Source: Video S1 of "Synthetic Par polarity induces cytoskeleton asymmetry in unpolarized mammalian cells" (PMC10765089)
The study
The authors use a designed two-component protein material to cluster a chosen protein at the surface of cultured cells from the outside, as a tool for studying cortical polarity.

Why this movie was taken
It is part of the basic description of the clustering method. NIH/3T3 mouse fibroblasts stably expressing a transmembrane construct (GBP-TM-mScarlet: external anti-GFP nanobody, internal mScarlet), spread on fibronectin-coated coverslips, were incubated with B(c)-GFP, which binds the nanobody, then with A(d), which links B(c) into a hexagonal array. They were imaged live in 3D by sub-cellular light sheet microscopy at 37°C. One channel is shown in a black-red-white colour scale (brighter means more signal); it is probably B(c)-GFP, but the available text does not say. Single panel; the view changes from several cells to a closer view. The printed clock starts at 0:00:00 and seems to read about 15 s in the last frame; its calibration and the frame interval are not stated. The scale bar label appears to be 20 µm in the last frame.

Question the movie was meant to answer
Where on the cell surface do the arrays assemble, and how are they distributed, including on the side facing the coverslip?

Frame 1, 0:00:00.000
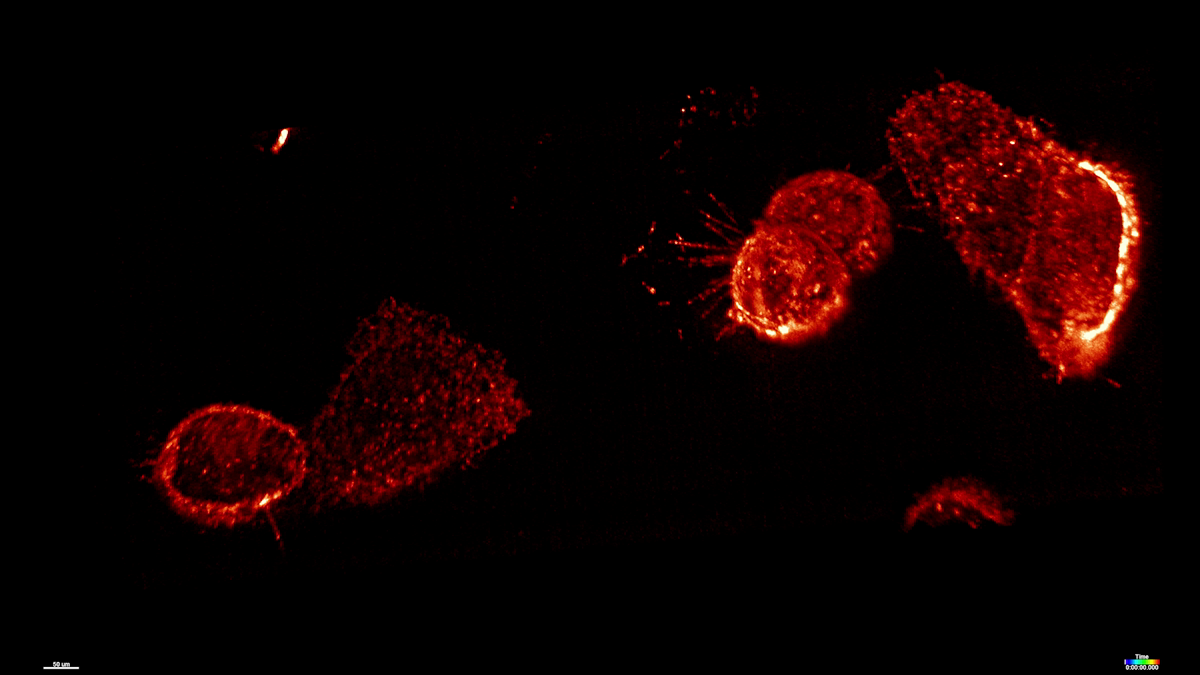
These fibroblasts carry an anti-GFP nanobody on the outside of the plasma membrane, joined through a transmembrane segment to mScarlet inside. B(c)-GFP added to the medium docks on the nanobody, and A(d) then links neighbouring B(c) units into a flat hexagonal lattice, gathering freely diffusing receptors into stable patches. Because assembly happens from outside, arrays should form wherever both proteins can reach membrane. The open question is the underside, where the cell's adhesion to fibronectin might keep the proteins out.

The signal, probably B(c)-GFP, already marks the surfaces of several cells. Well-spread cells carry a fine, low-contrast speckle with label between the grains, and more compact, rounded cells show a continuous rim. That is what B(c)-GFP docked on mobile receptors but not yet linked would look like, with the grains being membrane texture, although small early arrays or endosomes cannot be excluded. One of an adjoining pair extends thin processes labelled along their length, either filopodia or retraction fibres, so these too carry the construct. One large cell has an intense curved band near its edge: receptor may be concentrated there, or a steep or folded membrane may stack more signal along the line of sight. This view does not separate the upper surface from the coverslip-facing one, and a single frame cannot show assembly or movement.

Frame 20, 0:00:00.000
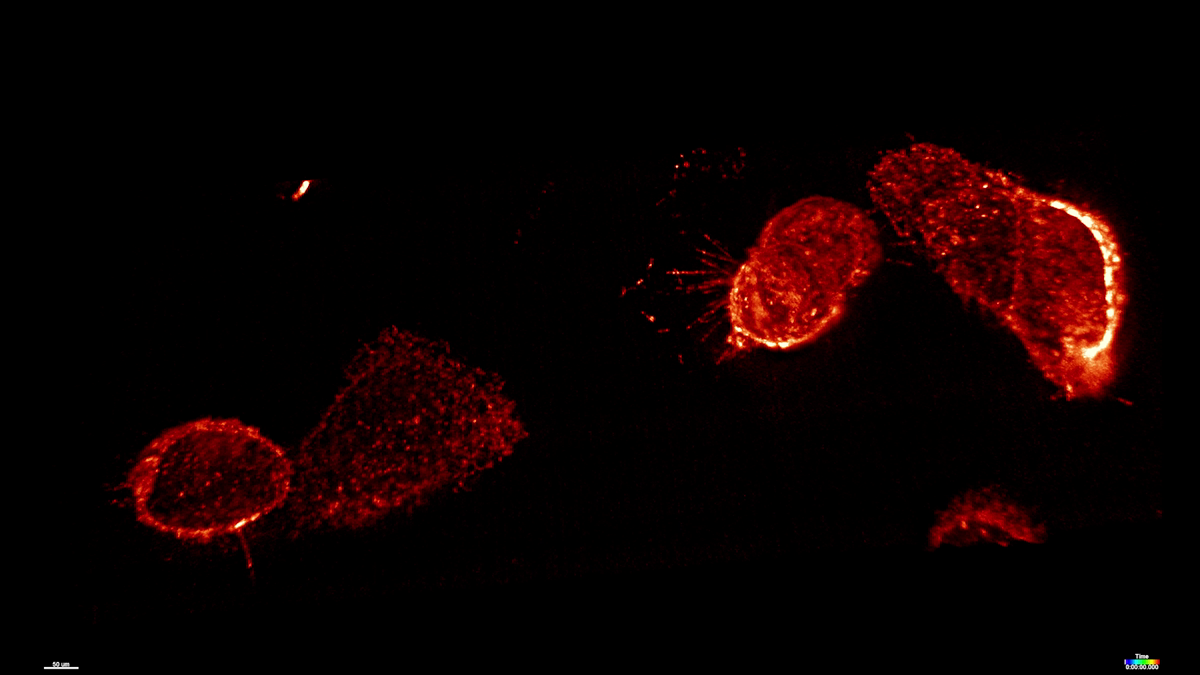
The cells have not visibly changed: the clock stays at zero while the same volume is tilted, so the shifts and foreshortening are not migration, contraction or array growth. What the tilt adds is depth. The adjoining compact cells now overlap into one outline, as expected if they stand well above the coverslip, while the spread cell stays a thin, speckled sheet, so its labelled membrane lies over a flattened cell body.

The intense curved band keeps its position and strength from the new angle. That makes chance line-of-sight overlap less likely and favours a real local concentration of labelled membrane, such as a ruffled or folded margin or a patch dense in receptor, although this modest tilt cannot tell these apart. A fine labelled line also crosses that "large cell", so it may be two abutting cells rather than one; a membrane ridge is the alternative. The coverslip-facing surface is still not separately visible.

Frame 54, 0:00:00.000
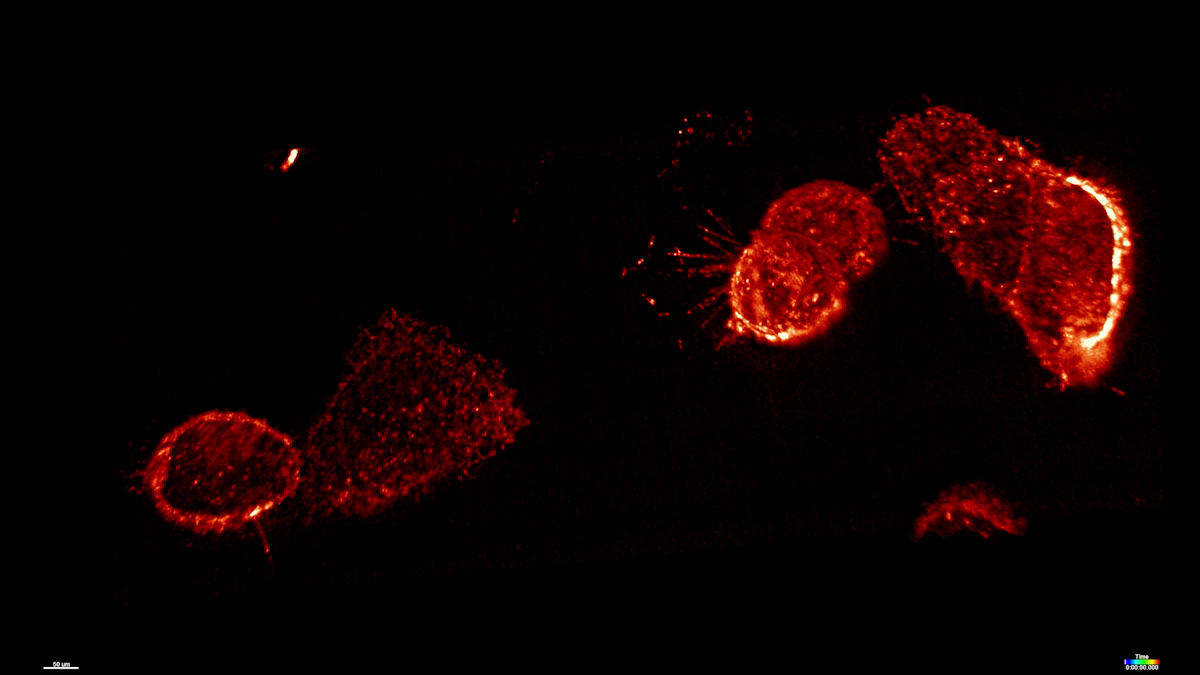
The fibroblasts themselves have not changed: the clock still reads zero, and the same volume tilts further and then swings back, so nothing here reports array assembly or cell movement.

The returning angle separates the compact pair again into two rounded bodies, each with its own labelled outline, pressed together along one side. Their overlap was therefore projection, and both cells carry construct over their exposed surfaces. The straight processes fan out from one of them toward isolated labelled spots. With the rounded shape, this fits retraction fibres still anchored to fibronectin, and the pair may be recently divided daughters, but no division or retraction is seen.

The fine line across the broad cell persists at every angle, which favours a real contact or membrane ridge over chance overlap. The intense marginal band persists too, though its cause remains open. Coverslip-facing membrane still cannot be distinguished.

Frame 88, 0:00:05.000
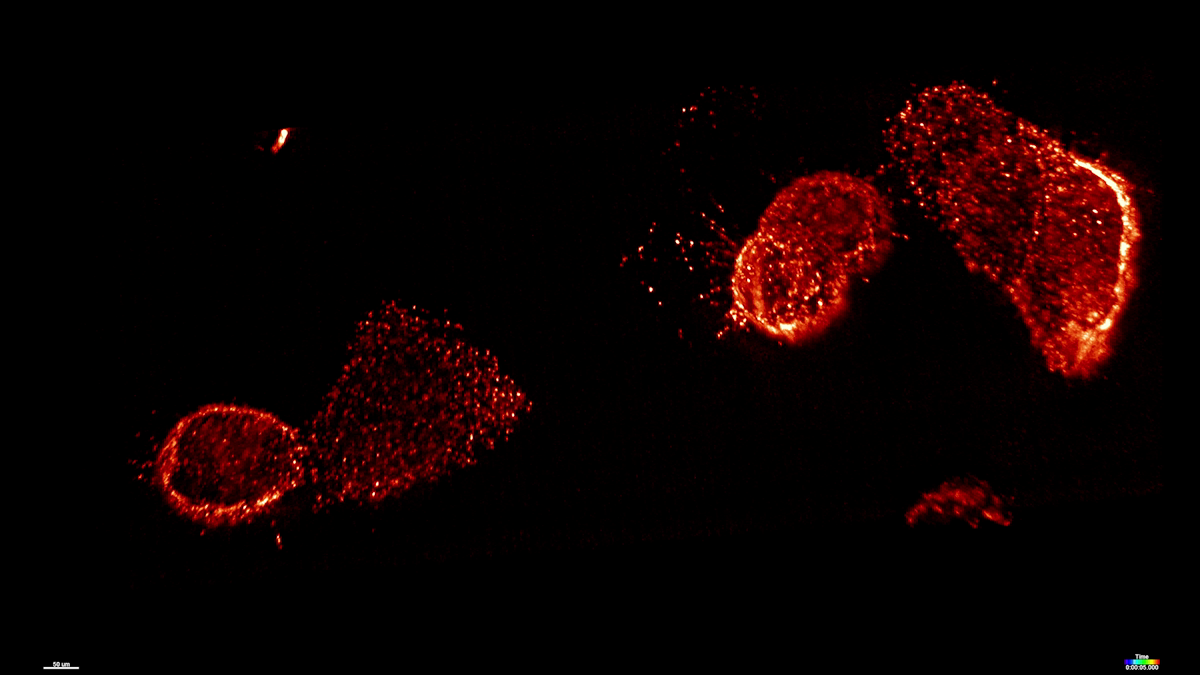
The fibroblasts' surface receptors have now gathered into discrete clusters, which is what array assembly should look like once A(d) reaches the membrane and links B(c) units already docked there. The label stays fine-grained through clock 3, except that spots brighten on the thin processes. At 4 the cell bodies follow, and within two clock steps the left spread cell goes from about 40 resolvable puncta to about 130 while its outline barely alters. That fits a soluble linker arriving from the medium better than each cell remodelling its membrane; endocytosis alone would probably not act so abruptly and so widely.

The margins lead. The spread cell's edge and the left rounded cell's rim sharpen first, while their centres have gained much less, as expected if linker reaches exposed membrane before enclosed membrane, though overlapping surfaces in thicker regions could hide early puncta. The thin processes show clustering best: their continuous label is replaced by rows of spots, probably receptors collected into arrays along surviving fibres, though some retraction cannot be excluded. The pair's upper cell responds weakly and stays mostly diffuse. The line across the broad cell also becomes beaded, while the marginal band stays largely continuous.

The clock advances by exactly one per recorded volume, so it is probably a volume count and gives no rate. Coverslip-facing membrane remains unresolved.

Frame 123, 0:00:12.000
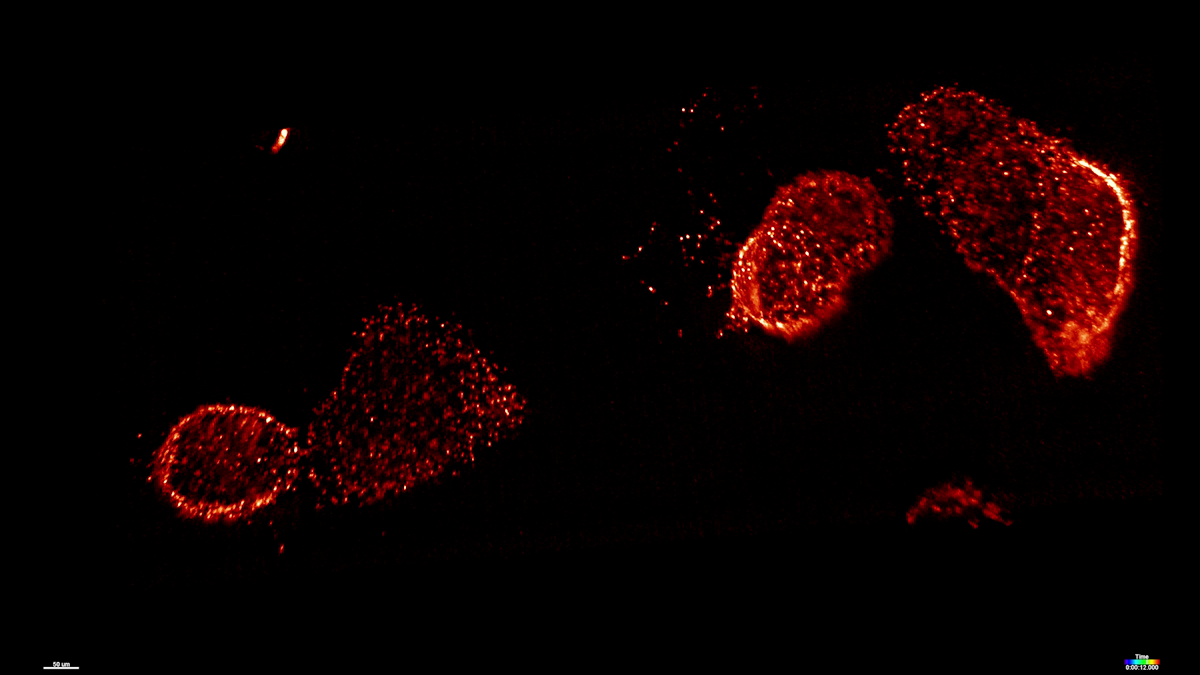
The fibroblasts' arrays are now maturing at the margins and still filling in toward the centres. On the left spread cell the total number of puncta hardly grows after the first burst, but its centre keeps gaining contrast until about clock 9, when the edge is already nearly complete. On the left rounded cell, spots sharpen across the outer face at about 6, one or two steps after the rim. Slow delivery of A(d) beneath the cell would produce this inward lag, although two overlapping surfaces could mask early central arrays. The rounded cell's nearly continuous rim also breaks into separate beads, which fits receptors being captured at the edges of existing lattices, or small arrays merging.

All cells dim, and so does an isolated speck of debris, so bleaching contributes; since contrast still rises, capture continues beneath it. Some arrays could also have been internalised, although clusters of this kind are reported to resist endocytosis [PMC7617542].

Cell outlines barely change, so clustering causes no obvious contraction or spreading here. Spots beside the compact pair thin out and regroup, probably as fibre-borne arrays merge or fibres are lost. The pair's upper cell remains mostly diffuse while its neighbour is densely punctate, perhaps reflecting receptor level, linker access or its height above the focal region. The marginal band begins to fade from the end nearest that cell's hazy corner.

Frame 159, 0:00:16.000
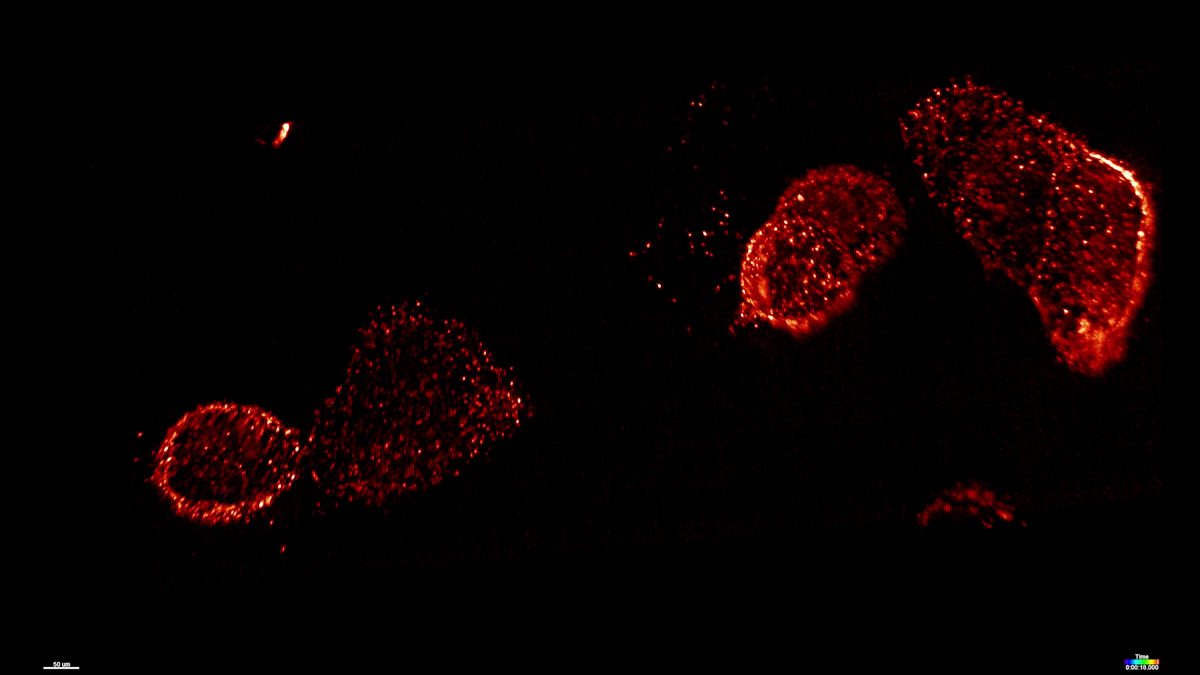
The fibroblasts' arrays have largely settled by clock 18: each spread cell keeps a similar scatter of discrete puncta, with no new burst of assembly. On the left spread cell, puncta and the membrane between them fade by about a quarter together, so contrast no longer rises. That is what bleaching does once most mobile receptors have been captured, leaving large, slowly diffusing lattices that rarely meet. The diffuse upper cell of the compact pair still gains contrast and now shows a few distinct puncta, so its clustering is probably delayed or weaker rather than absent. Spots on the fibres beside the pair thin out further, by merging, loss or fading. The marginal band has shrunk to its upper arc and faded elsewhere, more than the membrane beside it, so a fold may be flattening there, though its cause remains open.

The late shift of the cells is a tilt of the volume, not migration. It separates outlines lying at different heights: the left rounded cell now shows an inner arc within its rim, and the pair's lower cell a rounded outline around a dimmer interior. These may mark the boundary of the coverslip contact, with less array beneath, but a view into the cell's hollow interior would look similar. Coverslip-facing membrane therefore still needs a more underside view.

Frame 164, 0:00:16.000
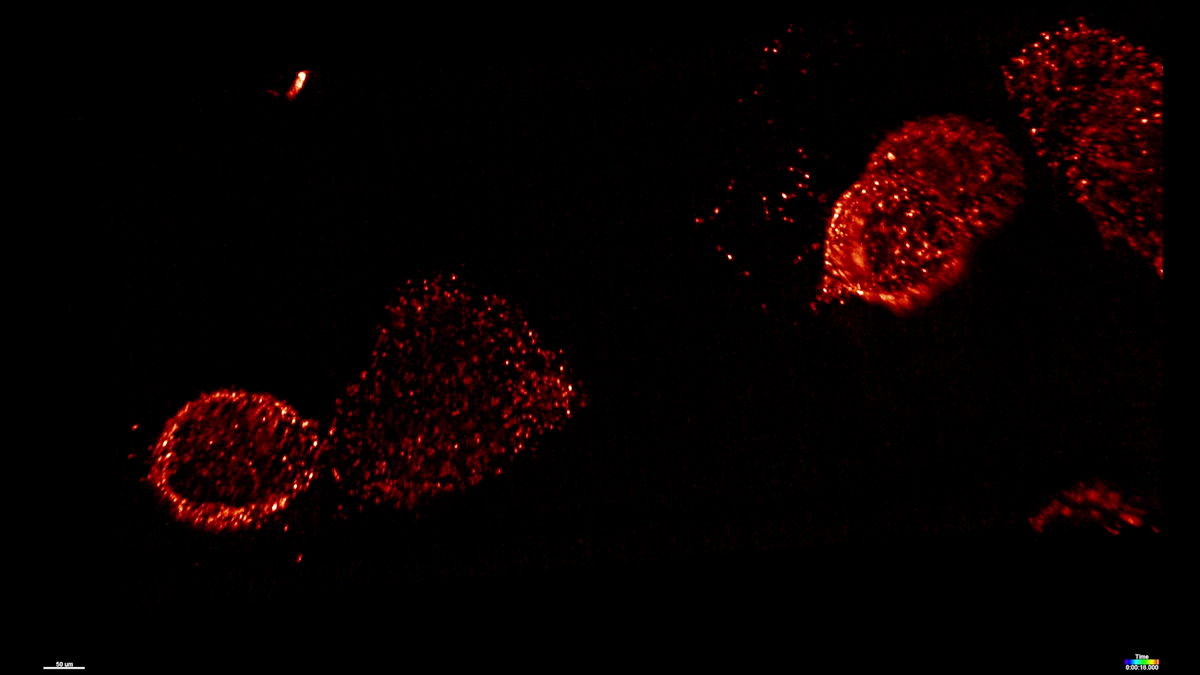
The fibroblasts are unchanged: the clock is held at 18 while the volume is enlarged and tilted, so their displacement is not migration and their apparent growth is not spreading. The puncta keep their arrangement and remain separate at this magnification, as expected for distinct arrays on the spread cells rather than a blurred continuous coat.

The new angle sorts the lower cell of the compact pair by height. About half of the bright puncta on its rounder, darker face, and the outer edge of its flank, move with the isolated spots outside the cell, so they probably lie at coverslip level. The inner edge of the bright flank and the opposite wall shift farther, as side membrane standing above the coverslip should. Separate arrays therefore very likely occupy this cell's underside, seen between steep, densely labelled walls that stack more signal along the line of sight. The pair's upper cell shifts mostly with the high walls, so its recorded membrane stands above the coverslip, which may add blur to its diffuse look. The left rounded cell likewise has a thick beaded rim around a sparser interior, but it shifts too little here to sort its heights. The cell with the marginal band is leaving the view, its cause still unsettled.

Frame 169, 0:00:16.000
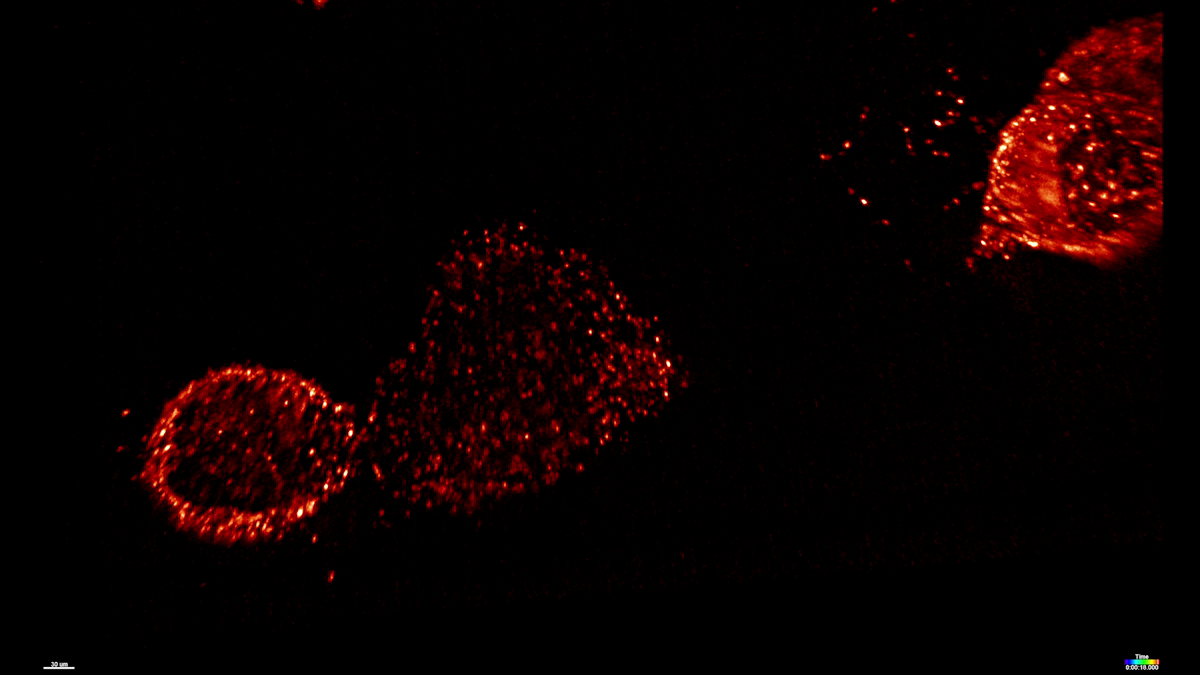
The fibroblasts and their arrays are unchanged: the clock stays at 18 while the view closes in on them.

The lower cell of the compact pair shows its side membrane more fully. Its bright flank widens more than the cell is enlarged, as expected of a wall rising from the coverslip and leaning over the base. The flank keeps a hazy signal between its puncta even as it opens out, so oblique stacking probably explains only part of its brightness; remaining unclustered receptor or arrays too close to resolve could contribute. The face carries bright puncta separated by darker membrane.

The presumed retraction fibres meet the flank's outer edge, which agrees with that edge lying at coverslip level; in dividing cells such fibres are tethered to the substrate at their tips [PMC7614879]. The darker face beside it then fits the adherent underside seen past the wall, carrying sparse but distinct arrays. The spread cell has puncta across its whole footprint, with no clear array-free zone, but its two surfaces probably overlap, so its underside is less certain.

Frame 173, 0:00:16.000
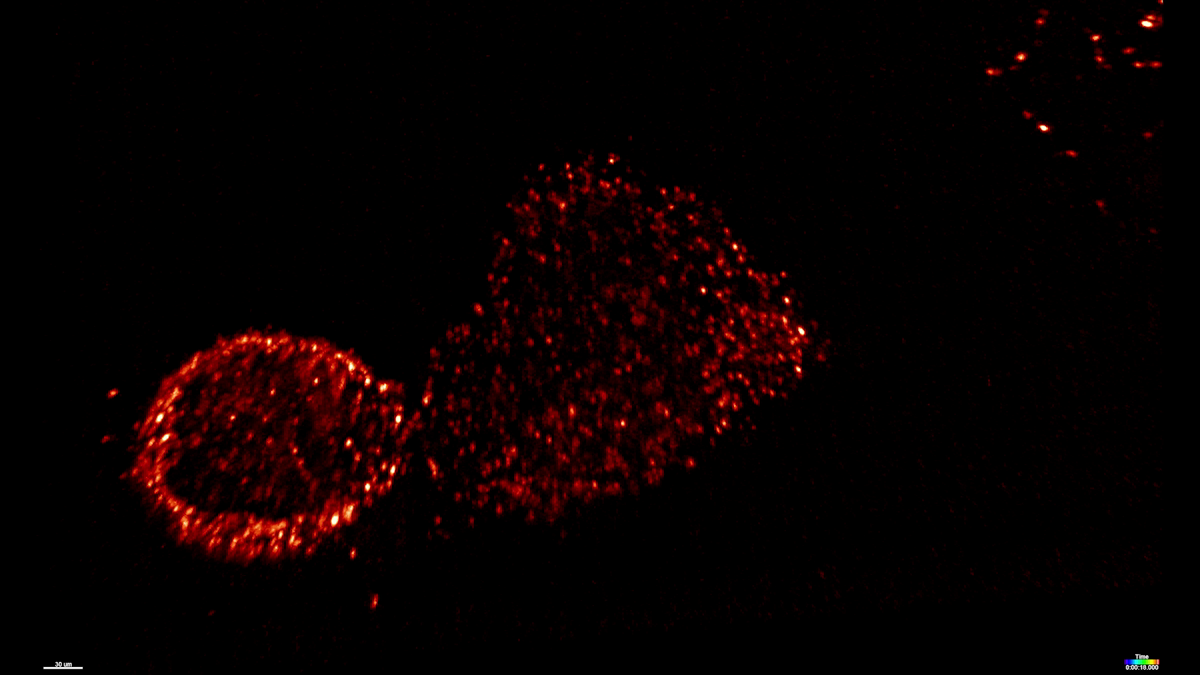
The fibroblasts and their arrays are unchanged: the clock stays at 18 while the view closes in on the left rounded cell and its spread neighbour, carrying the compact pair out of view.

The rounded cell's rim resolves into many packed puncta around a face where fainter puncta are more widely spaced. The rim is broader along one side, as expected of a standing side wall seen at a slant, so some of its apparent density is probably projection. The sparsest membrane is a crescent just inside that broad side. It could be a coverslip contact that A(d) or B(c) reaches poorly, but the face still has arrays, so any exclusion would be incomplete.

The spread cell's puncta remain separate over its whole footprint, though they crowd toward its tapered end, where the cell may be thinner, bringing both surfaces together, or genuinely richer in array. Which surface carries each punctum remains unresolved.

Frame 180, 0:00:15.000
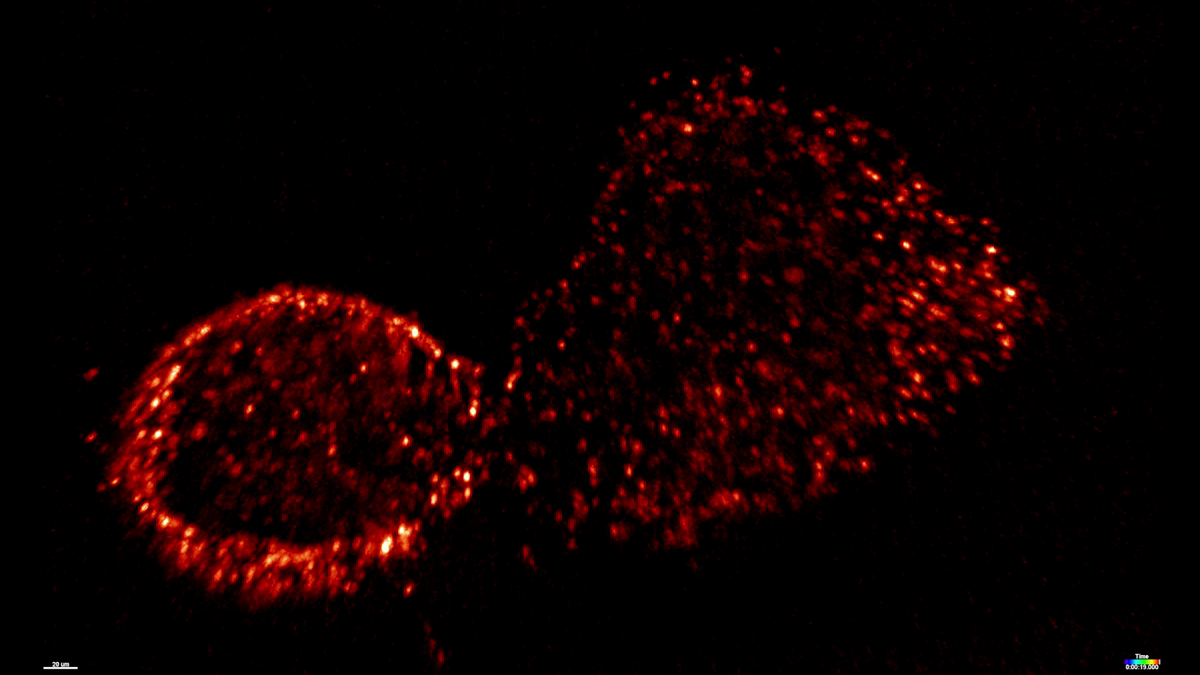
The fibroblasts' arrays hold their places as the clock moves on one step, from 18 to 19, in a closer view at a new tilt. The brightest puncta on the rounded cell's face keep their arrangement, and both outlines match, as expected of large, slowly diffusing lattices. Fainter spots change more, and one compact spot below the rounded cell, probably on debris or a fibre remnant, becomes a dim, broken streak, so small loose material moves between volumes while membrane arrays stay put.

The rounded cell's labelled wall is now thin on one side and broad on the opposite side, which supports a sloping side membrane seen at a slant. The sparse crescent inside the broad side persists, so it is probably real low-array membrane or the hollow between two surfaces, not a passing gap.

The spread cell's crowded tapered end opens into separate puncta, so blur does not explain the crowding, though overlap of its two surfaces still could. The coverslip-facing side shows no clear array-free zone, but remains unproven.

